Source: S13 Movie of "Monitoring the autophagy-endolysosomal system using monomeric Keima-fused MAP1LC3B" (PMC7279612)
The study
The authors made transgenic mice expressing mKeima-LC3B, a pH-sensitive fluorescent protein fused to the autophagy protein LC3B, and test it as a reporter of the autophagy-endolysosomal system in mice and in cultured cells.

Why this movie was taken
It is one of a series of medium-switch recordings with and without chloroquine (CQ, 50 µM), a lysosomotropic drug. Live mouse embryonic fibroblasts from mKeima-LC3B mice were kept in EBSS (starvation medium) for 60 min, then the medium was changed to EBSS + CQ. The exact moment of the change is not stated or labelled in the frames seen. Single panel, confocal, merge of two excitations of the same protein: green = excited at 458 nm (neutral pH), red = excited at 561 nm (acidic pH). The dots are mKeima-LC3B-positive compartments. Two z planes, one image about every 5 s; the printed clock runs from 0 to about 5 min 42 s. Scale bar 20 µm. The file repeats many frames.

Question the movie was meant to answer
Does the balance of red and green signal in starved cells respond to CQ, and if so when and where in the cell?

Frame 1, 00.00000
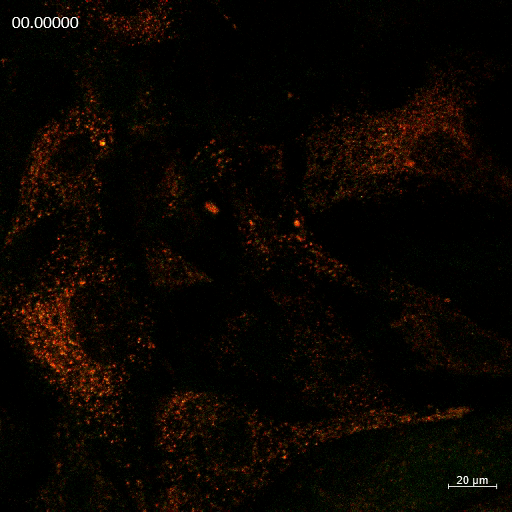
These embryonic fibroblasts are starved, and their mKeima-LC3B sits mainly in acidic compartments. Cytosolic LC3B is normally lipidated onto forming autophagosomes. The copies on the inner membrane are enclosed with the cargo and delivered to lysosomes, where the V-ATPase pumps in protons. Keima is known to resist lysosomal proteases, so it remains there as a pH sensor: 561 nm excitation reports acid, 458 nm reports near-neutral surroundings such as the cytosol or an unfused autophagosome.

Here hundreds of small puncta crowd around dark, oval nuclear regions and extend into the tapering processes, and the acidic signal dominates nearly all of them. That fits an hour in EBSS, although one frame cannot separate starvation-induced delivery from basal turnover. Many puncta also carry some neutral-form signal, perhaps from incompletely acidified compartments or from overlap of the two excitations. A few larger bodies may be clustered or enlarged lysosomes. One cell at the edge shows mostly faint, diffuse neutral signal, probably cytosolic reporter not yet delivered.

Chloroquine, a weak base, crosses membranes uncharged and is trapped by protonation in acidic lumens, raising their pH. If it acts here, existing puncta should shift toward the neutral form in place, without needing new autophagosomes.

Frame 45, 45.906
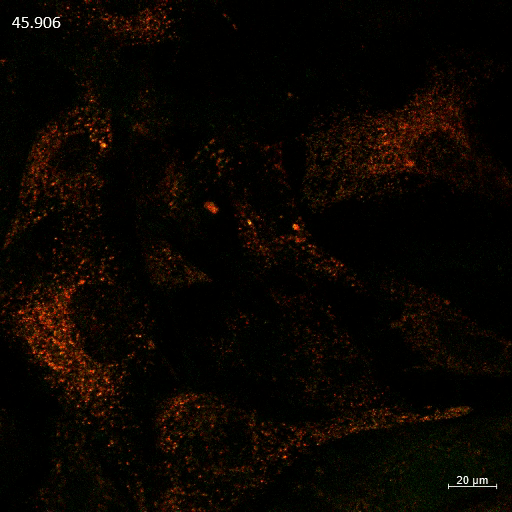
The puncta hold their acidic state through these 46 s: 561 nm-excited signal still dominates across the cells, including the dense perinuclear population and the tapering processes, with no sustained shift toward the neutral form. Keima's excitation switches reversibly with pH, so a large rise in lumenal pH should show without waiting for new LC3B delivery. Proton pumping therefore probably still balances proton leak. Either chloroquine has not yet reached these cells or too little has accumulated to overcome their buffering and pumping; the unmarked medium change leaves both open.

The small puncta rearrange locally while the perinuclear crowd keeps its overall distribution, consistent with short microtubule-based movements and jostling, although individual puncta cannot be tracked reliably here. The larger bodies stay within about a micrometre or two of their starting places. One in the central cell looks slightly richer in neutral-form signal at the end, but a lone change this small could be focus or noise.

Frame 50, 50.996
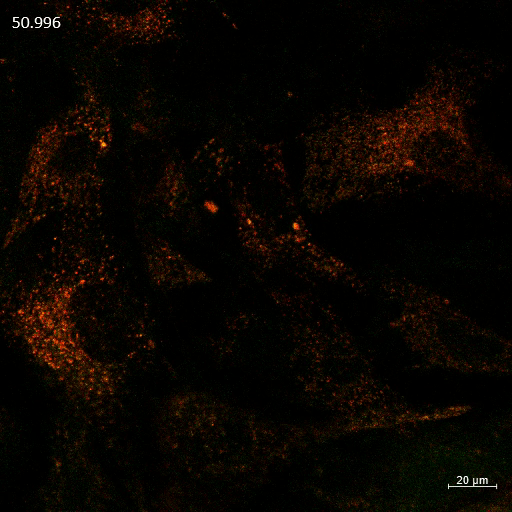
The starved fibroblasts probably still maintain acidic lumens. Across the upper cells, the puncta and larger bodies keep their dominant 561 nm-excited signal and their positions, so neither widespread alkalinization nor a wave of new autophagosomes is evident.

In the lower cells, many acidic puncta become dim and blurred within one 5 s step, and the remaining signal looks more mixed with the neutral form. Chloroquine could raise pH quickly where it arrives first, but that would not by itself blur the puncta. The loss also cuts across the large left-hand cell, whose upper perinuclear population stays bright while its lower population fades, and some puncta in the thin neighbouring cell become clearer. Lysosomes in one cell should meet the drug almost together, so a focus shift partway through the scan, perhaps from the medium being changed, is the likelier cause. A true pH response would need the neutral-form signal to rise in puncta that are again in focus.

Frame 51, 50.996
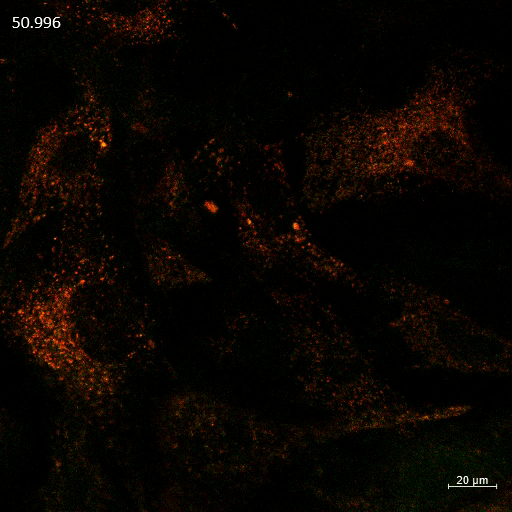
No biological time passes here. The clock still reads 50.996 and the fibroblasts show the same puncta, larger bodies and 561 nm-dominant signal in the same places, so this is a repeat of the same scan. It says nothing about whether lysosomal pH is holding steady, and it is not a second observation of the blurring in the lower cells. Whether that loss was a focus shift or an early chloroquine effect remains open until the next new scan.

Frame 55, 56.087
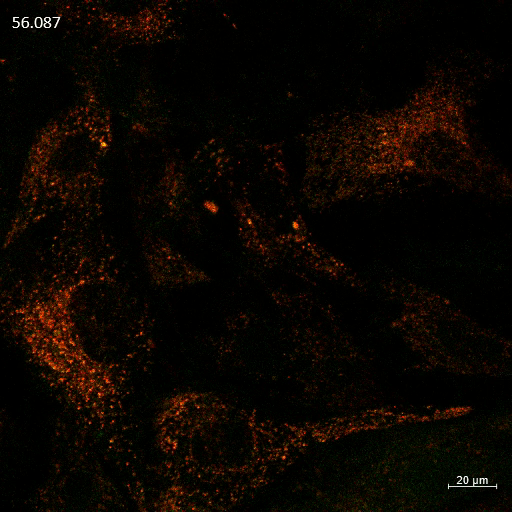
The lysosomal compartments in the lower fibroblasts are still there and still acidic. Within one 5 s step, puncta that had blurred are sharp again and dominated by 561 nm-excited signal: around the dark nuclear region of the lower cell, along its tapering process, and in the lower perinuclear crowd of the large left-hand cell. This settles the earlier question in favour of a brief focus shift. Chloroquine trapped in lysosomes would hardly clear in 5 s with the drug still outside, and new autophagosomes could not form, fuse and acidify that fast. The thin neighbouring cell shows the converse, as its puncta, clearer during the blur, fade again while the plane returns.

The refocused puncta show no clear gain in neutral-form signal, so proton pumping probably still balances leak. If adding medium caused the jolt, which is only a guess, chloroquine may just be arriving without yet overcoming lumenal buffering.

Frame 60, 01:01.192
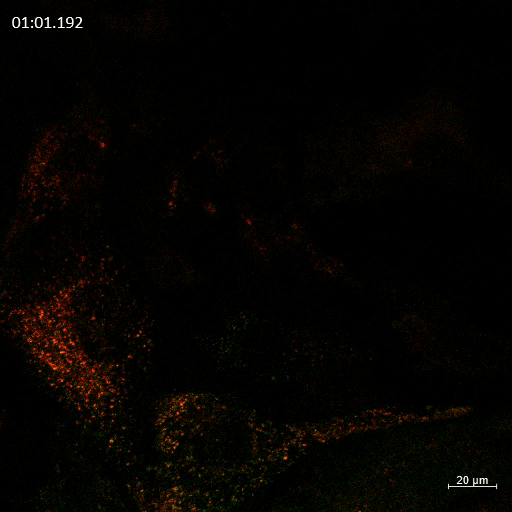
Lysosomes in several of the fibroblasts may be starting to lose acidity, the first plausible sign of chloroquine here. In the bottom cell, many puncta around the nucleus and toward its lower edge stay resolved but lose 561 nm-excited signal while the neutral-form signal holds. A thin cell above it also has small neutral-form-rich puncta where acidic signal dominated before. That is what trapped weak base should do: consume lumenal protons faster than the V-ATPase replaces them, shifting Keima already inside the compartment.

The response is not uniform, as the large left-hand cell keeps its acid-dominant perinuclear population. Uneven drug arrival or buffering could explain this.

The upper cells lose signal from both forms, including the larger bodies. Alkalinization should raise the neutral form, so this dimming is probably a second focus disturbance; the authors' EBSS-to-EBSS movie shows similar dimming around its exchange, without a lasting shift in balance. What remains in the outer part of the upper-right cell is nevertheless already less acid-dominant, so that cell is probably responding too, whereas the upper-left cell's dimmed puncta stay fully acid-dominant. The signal is weak there, so the shift must persist to count.

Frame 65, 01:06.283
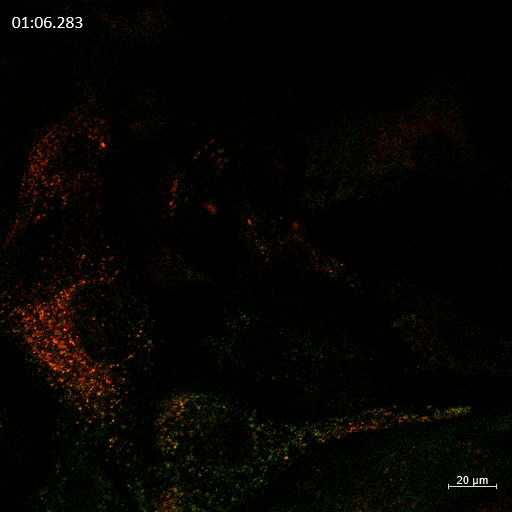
The fibroblasts' lysosomal compartments are probably losing acidity now, unevenly from cell to cell. The bottom cell passes the persistence test: its puncta stay resolved around the same dark nucleus, but neutral-form signal now rivals or dominates the 561 nm signal in many of them, especially toward the process base and at the process tip. The thin cell above keeps its neutral-form puncta, and the outer part of the upper-right cell, still dim, is already mostly neutral-form, at least as far along as the bottom cell. Because the puncta keep their general arrangement over 5 s, Keima already inside them is probably switching form as chloroquine soaks up protons, rather than new autophagosomes forming.

Within the bottom cell, a perinuclear group and the middle of the process stay more acidic. In other cells, peripheral lysosomes are often less acidic, pump less and leak more protons (reviewed in PMC12864862), so they might cross Keima's switching range first.

The upper-left and central cells regain sharp puncta and larger bodies that remain acid-dominant, supporting the focus explanation for their dimming. The large left-hand cell's dense population also holds, perhaps through stronger pumping or later drug arrival, but its scattered puncta on the far side of the nucleus are already turning mixed.

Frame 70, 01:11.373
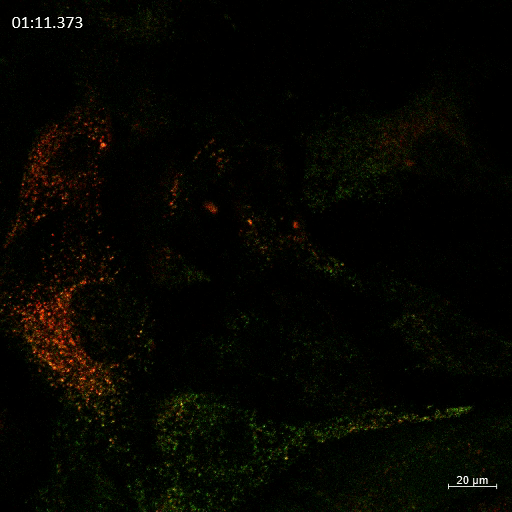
The loss of lysosomal acidity is deepening and spreading, still at different rates between and within cells. In the bottom cell, the perinuclear group and mid-process that had lagged are now losing their 561 nm dominance, and neutral-form signal prevails in most puncta. With the cell's outline and general puncta pattern kept, Keima already inside these compartments is probably switching as proton consumption by chloroquine outruns pumping.

The large left-hand cell no longer holds everywhere: puncta along the lower end and outer flank of its dense population look more mixed, while the core beside the nucleus stays acidic. In the upper-right cell, neutral-form signal rises in the outer region but the juxtanuclear zone remains acid-dominant, supporting the idea that peripheral compartments switch first, although diffuse cytosolic reporter coming into focus could add to it.

The central cell's larger bodies remain strongly acidic. Their lower surface-to-volume ratio or greater buffering might slow the change. The upper-left cell still shows little response.

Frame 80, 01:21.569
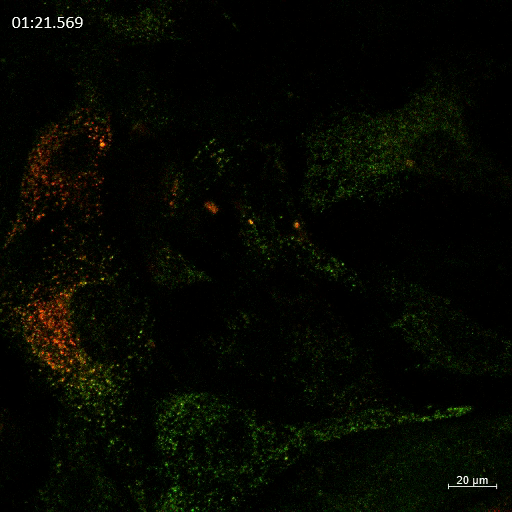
Loss of acidity now reaches nearly every cell, advancing in the large left-hand cell from the ends of its lysosome population toward the core. Its lower puncta become mixed by 01:16 and mostly neutral-form-rich by 01:21. The scattered puncta above the nucleus follow, while the dense group beside it stays acidic but shrinks. Drug arrival at the cell cannot easily explain this difference within one cytoplasm, as I suggested for this cell earlier. More likely, core lysosomes start more acidic or pump harder, or the crowded cluster soaks up chloroquine so each lysosome receives less.

The central cell gives the clearest evidence for switching in place: its small arc of discrete puncta keeps its arrangement while going from acidic to mixed to largely neutral. The upper-right cell's juxtanuclear zone loses its 561 nm dominance, so cytosolic reporter alone cannot account for its shift. The bottom cell has almost fully switched.

The central cell's largest body remains acid-dominant with slightly more neutral-form signal, while its two smaller bright bodies are ahead of it, one of them already about evenly mixed. The upper-left cell still lags.

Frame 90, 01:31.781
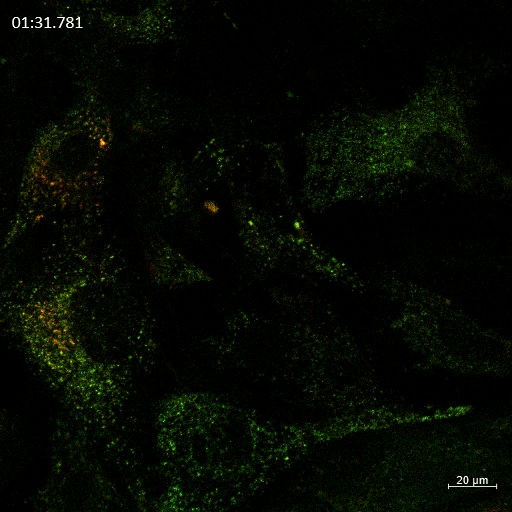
The last acidic strongholds are giving way as proton loss reaches lysosomes that had resisted. In the large left-hand cell, the core beside the nucleus becomes mixed by 01:26, and by 01:31 only scattered acidic puncta remain among neutral-form-rich ones. Neighbours differ within this small area, so individual lysosomes probably differ in starting pH, buffering or pumping, beyond any effect of location or crowding.

The upper-left cell now responds too: its outer margin and lower process gain neutral-form signal first, while puncta just below the nucleus stay more acidic, repeating the periphery-first pattern.

The central cell's two smaller bright bodies pass from acidic through mixed to largely neutral without moving away, whereas its largest body shifts only partway. That fits slower change at lower surface-to-volume ratio, but a small bright body in the upper-left cell also stays acidic, so size is not the only factor. The bottom cell shows no recovery, suggesting that pumping cannot restore acidity on this timescale.

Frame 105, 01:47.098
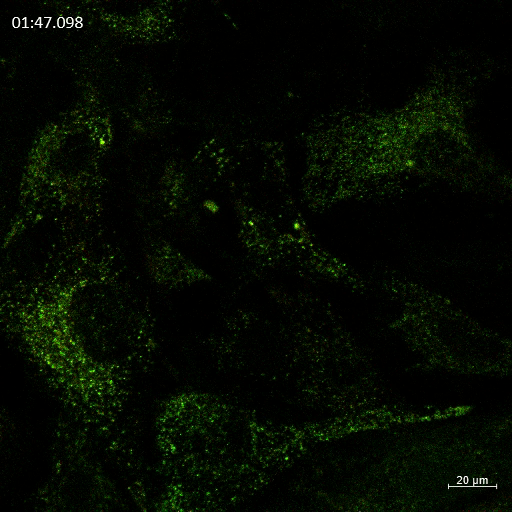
The starved fibroblasts have now lost nearly all their lysosomal acidity, and the differences between compartments were of timing: the late ones were delayed, not resistant. The large left-hand cell's core becomes mixed by 01:36, and by 01:47 its puncta are mostly neutral-form-rich, still packed beside the nucleus. The upper-left cell follows, its subnuclear puncta losing 561 nm dominance by 01:42 and leaving a few dim, more acidic ones.

The central cell's largest body and the upper-left cell's small bright one switch almost together, from acidic through mixed to neutral, with little movement. Size therefore looks like a weak explanation for the delay; starting pH, buffering or pumping probably matters more.

The bottom cell, one of the early switchers along with the outer part of the upper-right cell, barely changes. Its lysosomes may be at a new balance between pumping and chloroquine uptake, or Keima may be near the limit of its range. The retained arrangement and speed, about 45 s from first signs, favour alkalinization of existing compartments over accumulation of new autophagosomes.

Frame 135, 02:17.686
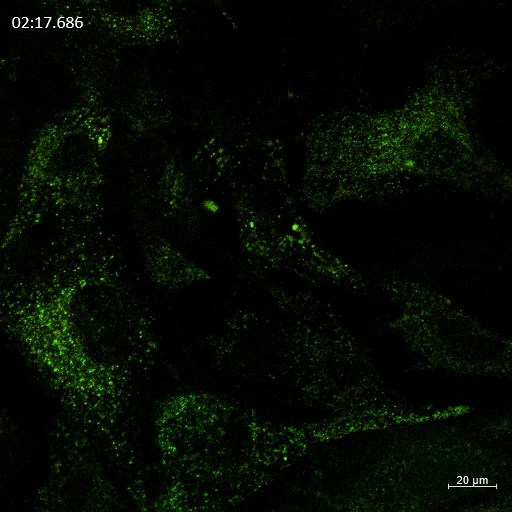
The lysosomes have settled into a near-neutral plateau, with only the last acidic remnants still converting. After the steep switch, these 30 s bring slow change: the large left-hand cell's core loses most of its remaining mixed puncta, the upper-left cell's subnuclear group loses its few acidic ones, and the central cell's largest body becomes somewhat more neutral-form-rich. This supports delay rather than resistance in the late compartments.

No cell regains 561 nm dominance, so the V-ATPase, if still pumping, is not restoring acidity against continued chloroquine entry. The plateau need not mean that lumenal pH has stopped rising, because Keima responds little once mostly in its neutral form.

The puncta keep jostling locally while the perinuclear crowds and larger bodies hold their places, so alkalinization has not visibly dispersed the lysosomes. Nor do puncta clearly multiply or swell. In other work, chloroquine causes LC3 accumulation and vacuolation, but usually over longer times.

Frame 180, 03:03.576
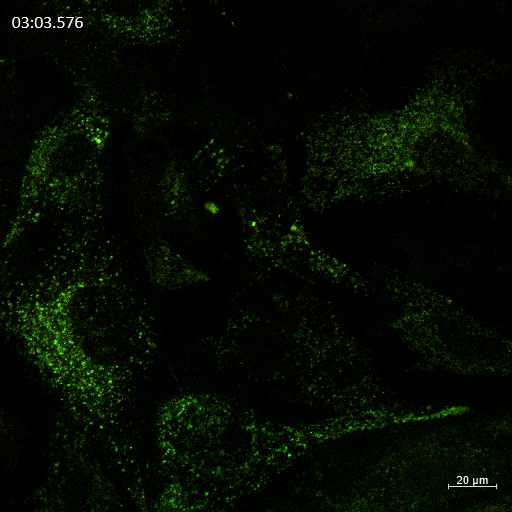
The fibroblasts' lysosomes stay near neutral for another 46 s, with no visible recovery in any cell. Neutral-form signal still dominates the large left-hand cell's perinuclear crowd, the bottom cell and its process, and the upper-right cell, so chloroquine entry probably continues to offset any proton pumping. A little 561 nm-excited signal persists in the left-hand cell's core and in the central cell's largest body, without a clear further decline. It could mean slight remaining acidity, or simply the weak 561 nm excitation of neutral Keima, and this merge cannot separate them.

The compartments otherwise look structurally intact: small puncta jostle, while the central cell's arc of puncta and its larger bodies stay near their places. One of its smaller bodies and some puncta near its upper end dim, but without matching changes across the cells, this is more likely movement out of focus than loss of reporter. Puncta do not clearly multiply or swell, so autophagosome build-up is still not evident about two minutes after the first pH shift.

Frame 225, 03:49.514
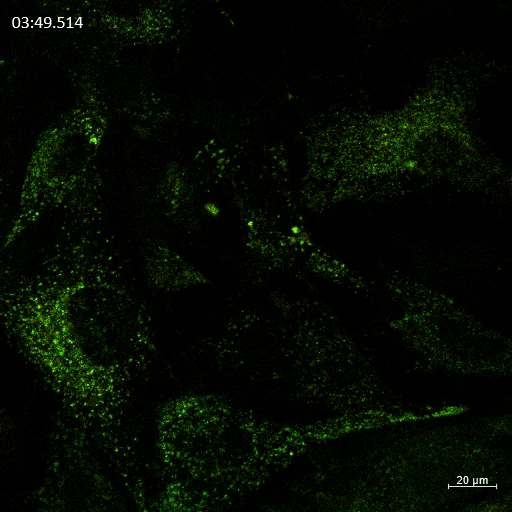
The fibroblasts' lysosomes remain near neutral for another 46 s, now almost three minutes after the first pH shift, and no cell regains 561 nm dominance. Chloroquine entry probably still offsets any proton pumping. The large left-hand cell's perinuclear crowd and the central cell's largest body keep their faint 561 nm-excited signal without a clear trend, so they too appear to have reached their plateau.

The upper-left cell is now changing shape: the flank beside its nucleus draws inward by several micrometres, and the bright cluster on that side moves about 1.6 µm the same way, faster than landmarks in other cells. A cell pulling in its margin explains both better than focus drift or separate transport of the cluster. Contraction or loosening of adhesion could do this, and whether it is linked to chloroquine is unknown here.

In the central cell, one smaller body brightens over the second half of the interval and puncta near its upper end become clearer again. This supports the earlier view that such dimming was movement through the focal plane, since lost reporter would not return this way. Puncta neither clearly multiply nor swell, leaving no visible autophagosome build-up or vacuolation yet.

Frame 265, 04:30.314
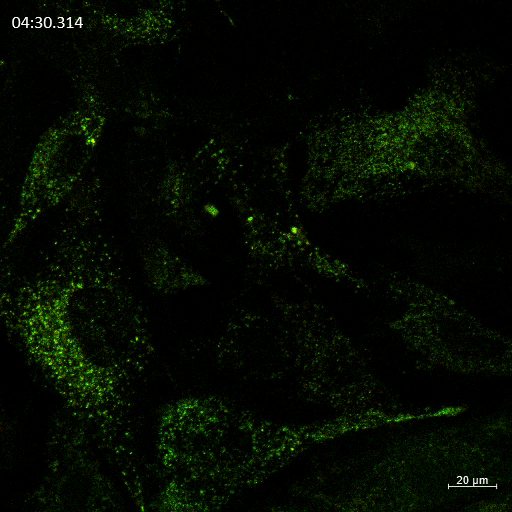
The fibroblasts' lysosomes remain near neutral for another 41 s, about three and a half minutes after the first pH shift, with no sustained return of 561 nm dominance in any cell. The large left-hand cell's perinuclear crowd and the bottom cell keep bright, discrete, neutral-form-rich puncta. This retention argues against widespread lysosomal rupture as the cause of the lost acidity, since escaping Keima should turn diffuse as puncta faded. Chloroquine buffering inside largely intact membranes fits better, although a leak of protons alone cannot be excluded.

The upper-left cell keeps pulling in its inner flank: the region below its nucleus loses most of its puncta, and the bright cluster moves about another micrometre with the margin. Its compartments stay sharp as the outline narrows, so the cell is probably contracting or detaching rather than slipping out of focus.

Neutralized compartments can also move on their own: one smaller body in the central cell shifts about 2 µm while the largest nearby stays put. Motor transport is a likely cause, as motors act on the cytosolic face and need not depend on lumenal acid, but local cell movement could contribute. Puncta still do not clearly multiply or swell.

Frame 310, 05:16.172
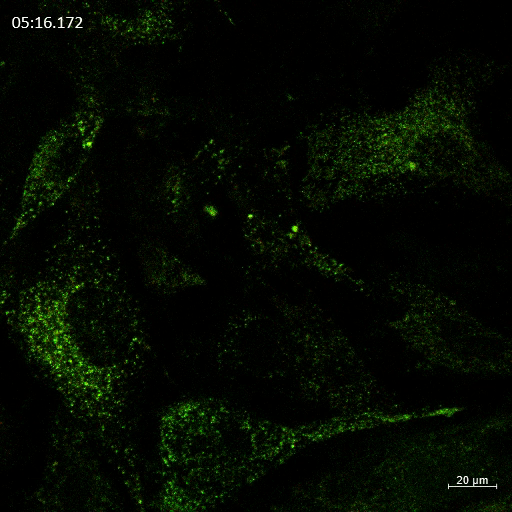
The lysosomes stay near neutral for another 46 s, more than four minutes after the first pH shift. Neutral-form signal still prevails in every cell. The few mixed puncta in the large left-hand cell's core only flicker between scans, so they do not show acidity returning.

Some cells go on drawing in their margins. The upper-left cell narrows to a spindle, carrying its bright cluster another one to two micrometres inward, and the tip of the bottom cell's process withdraws by about 2 µm. The large left-hand cell's perinuclear crowd keeps its shape while its puncta jostle, so the retraction is not shared equally.

Puncta still do not clearly multiply or swell. In other cells, an autophagosome takes several minutes to form, so even if chloroquine already blocks turnover, few would be expected to have accumulated. The plateau also limits the reporter: a new, unfused autophagosome and a neutralized lysosome would both carry neutral-form Keima, so modest build-up could be hidden among the existing puncta.

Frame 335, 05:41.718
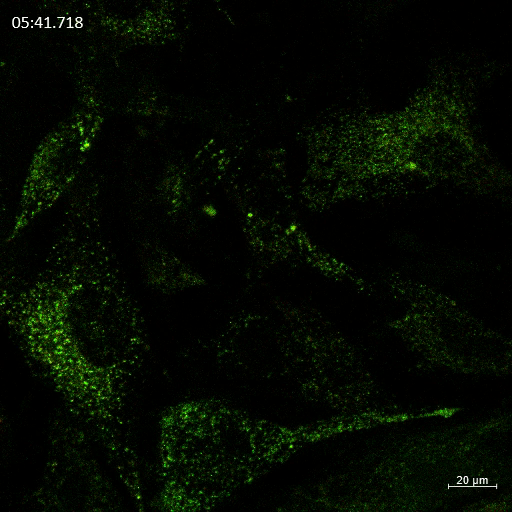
The fibroblasts' lysosomes stay near neutral through these last 26 s, about four and a half minutes after the first pH shift, with neutral-form Keima still prevailing in every cell. If pumps are still running, they have not restored visible acidity. The large left-hand cell keeps its discrete perinuclear puncta, which jostle without dispersing. The upper-left cell remains a narrow spindle, and its bright cluster moves inward another micrometre or so with the retracting margin. Puncta do not clearly swell or multiply.

Taken together, the starved cells held acidic lumens for about a minute, then lost most of that acidity in roughly 45 s, often from the periphery toward the nucleus and at different times in different cells. That speed and the retained puncta fit chloroquine neutralizing existing compartments. In the authors' matching EBSS-to-EBSS movie, the exchange without drug disturbs the image but leaves the balance of the two forms unchanged, which supports chloroquine as the cause. The unmarked medium change still leaves the drug's exact delay unknown. Any later block in autophagic turnover lies beyond this recording.

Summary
Fibroblasts enclose lipidated LC3B in autophagosomes, which deliver it to lysosomes acidified by the V-ATPase. mKeima-LC3B reports that acidity because its preferred excitation changes reversibly with pH. At 0 s, after about an hour of starvation, acid-form signal dominates nearly all puncta, and it still does at 56 s, despite a brief disturbance, probably of focus, at about 51 s.

From 01:01 to 01:06 several cells begin shifting toward neutral-form signal, including the bottom cell, the thin cell above it and the outer part of the upper-right cell. By 01:21 most cells have shifted, while the upper-left cell and the large left-hand cell's perinuclear core stay acidic. These and the largest bodies pass the midpoint at about 01:30 and follow by about 01:47. A near-neutral plateau is established by 02:17, and no cell recovers by 05:41. During the plateau the upper-left cell retracts to a narrow spindle.

The puncta largely keep their arrangement during the switch, so reporter already inside compartments probably changes form. Chloroquine, a weak base trapped by protonation, would consume lumenal protons faster than pumping restores them (PMC7189491). New autophagosomes would not explain such a rapid, field-wide conversion. The plateau does not show that pH has stopped changing, because Keima responds little once mostly neutral.

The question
The balance responds strongly. This movie clearly shows when it changes on the printed clock and where. The 56 s and 01:21 frames bracket the onset, first visible at 01:01 and convincing at 01:06, and 01:21 to 01:47 shows the late compartments converting. Nearly all visible puncta change, from cell edges and processes to perinuclear crowds. In the large left-hand cell the outer populations precede the core. The 03:03 and 05:41 frames show that the change lasts.

The control supports chloroquine as the cause. In the authors' EBSS-to-EBSS movie (S2) the exchange dims both forms for some 20 to 30 s but their balance stays put. What appears to be the same field of cells then switches within about 10 s when given DMEM + chloroquine (S12). The dimming at 51 and 61 s here resembles that exchange disturbance, so the drug probably arrived at about 51 to 61 s, seconds before the response; the unmarked change prevents an exact delay. The speed is not universal: fed cells moved to EBSS + chloroquine (S11) first look more acidic, then convert over minutes.

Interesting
1. Lysosomes resist for different times within one cytoplasm: at 01:21 the large left-hand cell's core is acidic while both ends have shifted. Core lysosomes may start more acidic and pump harder, as perinuclear lysosomes do in other cells (PMC12864862), or share a limited drug supply. I am confident of the pattern, not the cause. Calibrated ratiometric pH imaging, with lysosomes dispersed or pumps partly inhibited, would test it.

2. Whole cells also differ, and the two left-hand cells are both late, while cells toward the right and bottom are early. Drug may arrive unevenly, or cells may differ in uptake or buffering. The difference is clear, its cause uncertain. Perfusing chloroquine with a tracer dye, then reversing the flow, would separate these.

3. Some cell margins retract late. Between 02:17 and 05:41 the upper-left cell narrows near its nucleus from about 33 to 21 µm, carrying a bright cluster about 6 µm inward, and the bottom cell's process tip withdraws by about 5 µm. I am confident of the retraction, not the cause. In S12 a starved cell also draws in its outline after chloroquine, whereas in S2 that cell does not, but S12 also changed the nutrients. Weak bases can raise cytosolic pH and calcium in other cells (PMC6382017), which could drive contraction; ordinary motility or light stress could too. Calcium imaging and membrane-labelled z-stacks, with a no-drug control, would test it.

